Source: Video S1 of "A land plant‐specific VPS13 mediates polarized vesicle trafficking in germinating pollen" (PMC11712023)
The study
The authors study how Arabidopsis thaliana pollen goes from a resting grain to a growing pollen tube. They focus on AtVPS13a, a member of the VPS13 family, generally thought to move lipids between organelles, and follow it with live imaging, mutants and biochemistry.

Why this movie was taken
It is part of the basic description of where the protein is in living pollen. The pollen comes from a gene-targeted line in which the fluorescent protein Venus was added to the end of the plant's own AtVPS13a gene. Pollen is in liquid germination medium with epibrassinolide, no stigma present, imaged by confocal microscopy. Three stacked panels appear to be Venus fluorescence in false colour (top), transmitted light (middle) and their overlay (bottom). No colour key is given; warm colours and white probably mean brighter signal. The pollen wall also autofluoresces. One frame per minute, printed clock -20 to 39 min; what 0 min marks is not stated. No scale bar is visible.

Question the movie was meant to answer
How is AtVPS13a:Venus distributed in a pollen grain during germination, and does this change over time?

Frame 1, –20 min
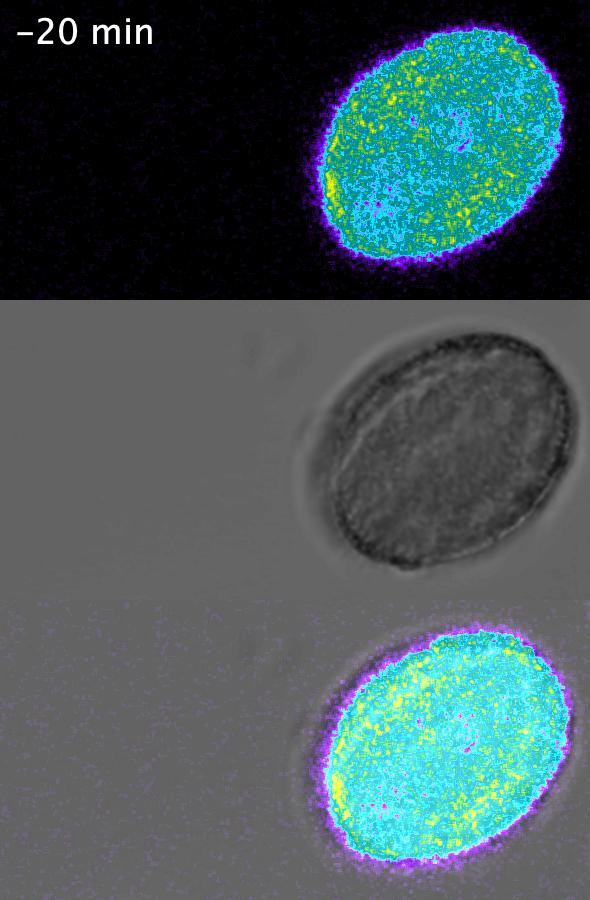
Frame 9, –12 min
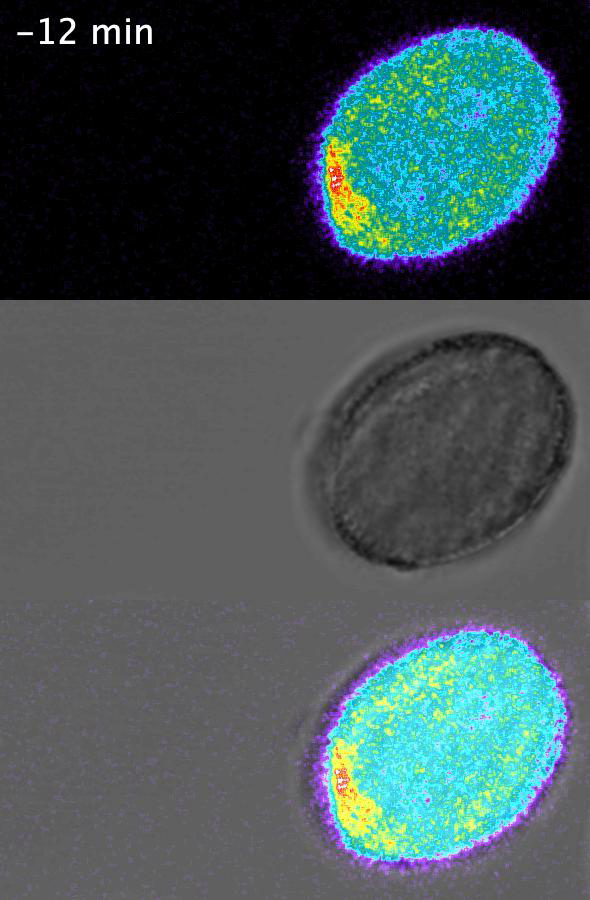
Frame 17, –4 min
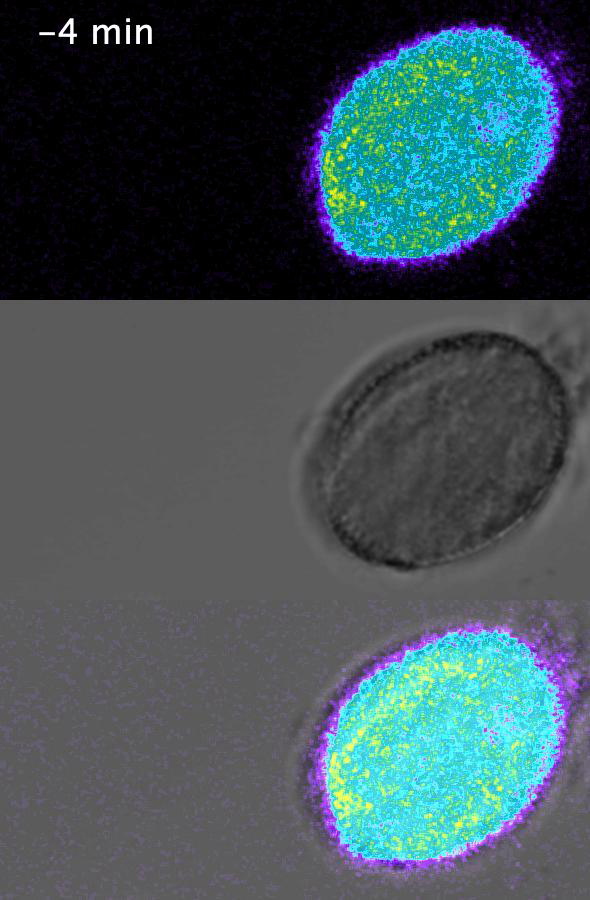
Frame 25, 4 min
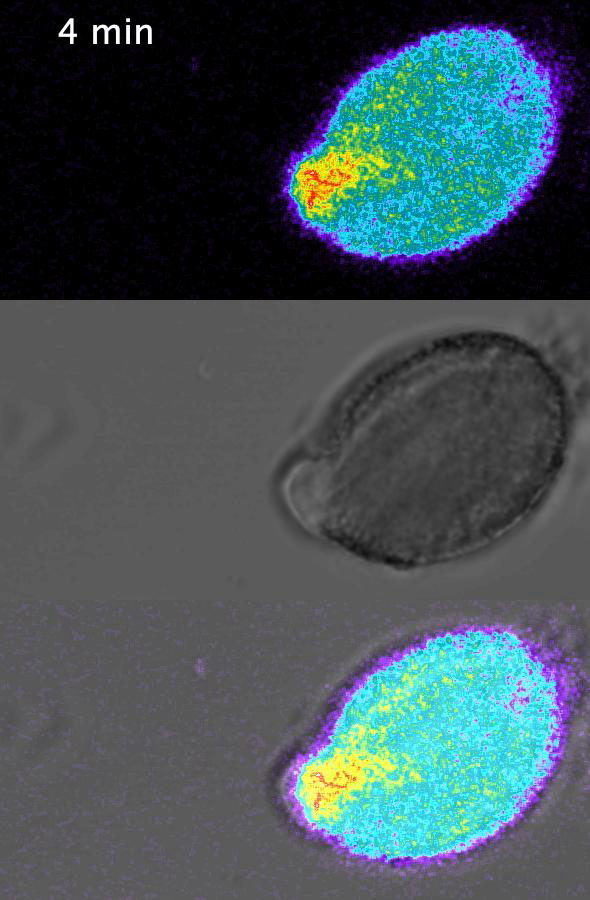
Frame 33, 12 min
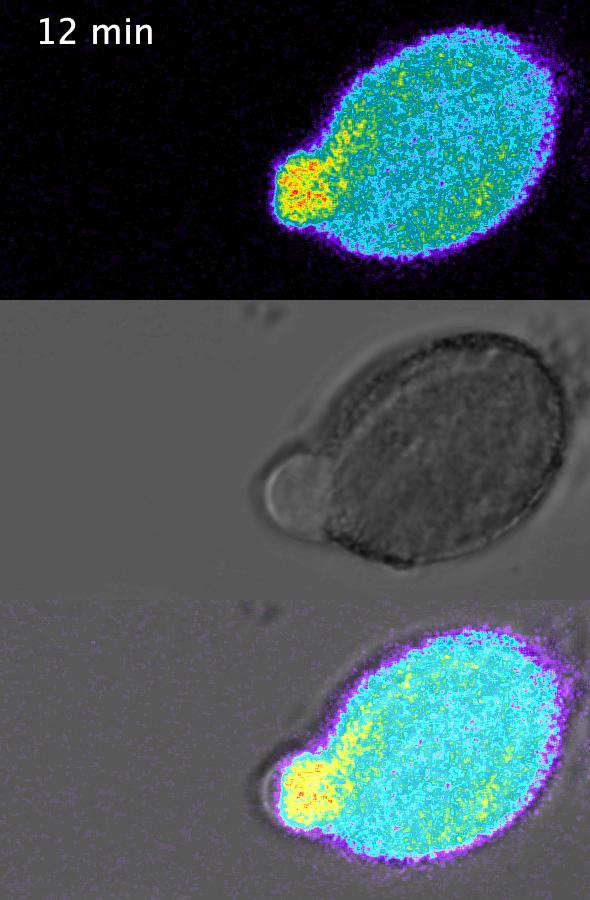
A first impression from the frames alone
AtVPS13a marks the future germination site, leaves it, then returns with the bulge. Frames: a faint cortical patch grows into a strong crescent (about -16 to -11 min), is almost gone by -8 min and only weakly recurs. The wall then bulges at this same end from 0 min and fills with Venus by 3 min. Established: vesicle-associated ARO1-GFP flares transiently before Arabidopsis germination. Inference: the site is remembered by something other than AtVPS13a accumulation (aperture, ROP domain or wall change). The first crescent could be a failed attempt, or a priming delivery that loosens the wall about 10 min before it yields.

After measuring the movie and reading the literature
Protein pulses at the pollen tube exit site
In one filmed pollen grain the protein AtVPS13a gathered at the future tube exit site, left within about three to four minutes and returned as the wall bulged, a sequence the source paper already shows in a figure and which resembles known pulses of related proteins.

What cannot be tested comes first: this grain carries no calcium or vesicle marker and no free fluorophore, so the cause of the pattern stays open.

When a pollen grain wakes it must choose one spot through which to push the tube. In this grain (1 of 1) AtVPS13a:Venus gathers at that spot, leaves and comes back. Exit-pole cortex rises from 1.04 to 1.42 times the grain mean between -20 and -12 min, is back at 1.04 by -8, touches 1.18 at -5, and reaches 1.24 at +2 as the wall, first seen bulging at 0 to 1 min, pushes out. Crescent and bulge agree within about 15 degrees. Among 24 cortical positions, the large first peak occurs only around the exit side. Registration, sharpness and outline are stable across the loss; movement out of the optical plane remains possible. Part of the bright material moves along the upper flank as it shrinks.

The first reader saw the pattern correctly. Its meaning is less certain. I favour, at about 60%, one unusually large pulse among irregular pulses, with the loss a trough. The paper plots such fluctuations in a dozen grains, with the vesicle marker RabA4B and after calcium peaks. In one grain of Video S4, polar Venus follows polar calcium (r 0.69; 0 of 97 shifted controls as high; other regions at most 0.37).

Several measurements go against this. The -5 rise is no larger than fluctuations elsewhere on the grain. In S4, Venus varies as much at the opposite pole as at the germination pole. My lag was 0.5 min rather than the published 2.74 min. So a two-phase scheme, a mark followed by a separate growth accumulation, stays a serious rival at about 27%.

Nor is the crescent a rule: full sequence 0 of 2 other movies; one S3 grain bulged with its bright sector appearing only about then; the 19-grain summary has flat medians until about -4 min, though averaging could hide unsynchronised pulses.

The paper prints the exact sequence in Fig. 4d but its text notes only the increase. The nearest outside work is close: GEF8, GEF9 and GEF11 accumulate, are lost and reappear when growth starts, sometimes shifted sideways, and ARO1 vesicles 'knock' once or twice before germination, with wall softening proposed. That the site is remembered by something besides AtVPS13a is sensible but untested. The finding is real, already pictured and of a known kind; I score it low.

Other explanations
1. Two distinct phases (an initiation mark, then a growth-start accumulation), as proposed for ROPGEFs: about 27%. For: one large crescent, loss, return with growth, matching GEF8/9/11 timing; the only significant early event in this grain is the first one. Against: many fluctuations in the paper's traces. Not fully exclusive of the best reading, and this movie cannot separate them.
2. Optical or volume effect (local focal change, rotation, cytoplasm displacement): about 8%. For: single section, no free-fluorophore control, near-zero lag between channels in S4. Against: stable registration, sharpness and outline; one-sided large crescent.
3. Failed attempt, then a retry: about 5%. For: crescent lost without a bulge. Against: same site, no wall change visible until 0 min; one or two peaks precede germination in most ARO1 pollen.
4. Site remembered by something other than AtVPS13a (aperture, ROP domain, wall plaque): compatible with all of the above, not scored against them, untested here. The timing of the first hydration calcium spike is unchanged in atvps13a pollen, and ROPGEF domains drift and return too.

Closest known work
PMC11712023 (source, opened): same grain printed in Fig. 4d, and oscillating AtVPS13a peaks; differs only in not discussing the loss and return.
PMC12043234 (opened): nearest outside result. GEF8/9/11 accumulate within 15 min before germination for 2-12 min, are lost, and reappear when growth starts ('biphasic'), sometimes shifted laterally. Same sequence; different, plasma-membrane proteins.
PMC4404733 (opened): ARO1-GFP vesicles peak under the future exit site, e.g. 18 and 12 min before germination; 25 of 30 grains show at least one peak there, 50% show two; then build-up in the bulge. Targeted secretion and local wall softening are proposed. Different protein.
PMC5225640 (opened): SEC3A-GFP decorates the future germination site; passages read give no loss-and-return timing.
PMC7859277: seen in search only.
Left as new: only an explicit statement of the loss and sideways spread in one grain.

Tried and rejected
- Drift, focus jump, sudden bleaching: not supported by registration, sharpness, area and whole-grain level.
- Random cortical flare for the first crescent: rejected for this grain by scanning 24 positions; for the -5 rise it is NOT rejected.
- Claim of a regular 6-10 min rhythm in this grain: dropped. Only two pre-emergence peaks, and later peaks come from a region that no longer follows the tip.
- First S4 pole region overlapped the plaque; replaced by a deeper region.
- S4 pole-specific pulsing by amplitude: not supported, controls fluctuate as much; only coupling to calcium is pole-specific. The circular-shift null uses one autocorrelated trace from one grain, so it is a weak test.
- Published 2.74 min lag: not reproduced (0.5 min in one grain).
- S3 sector kymographs: low contrast, display near the top of its scale, grains move; absence of pulses there counts little.

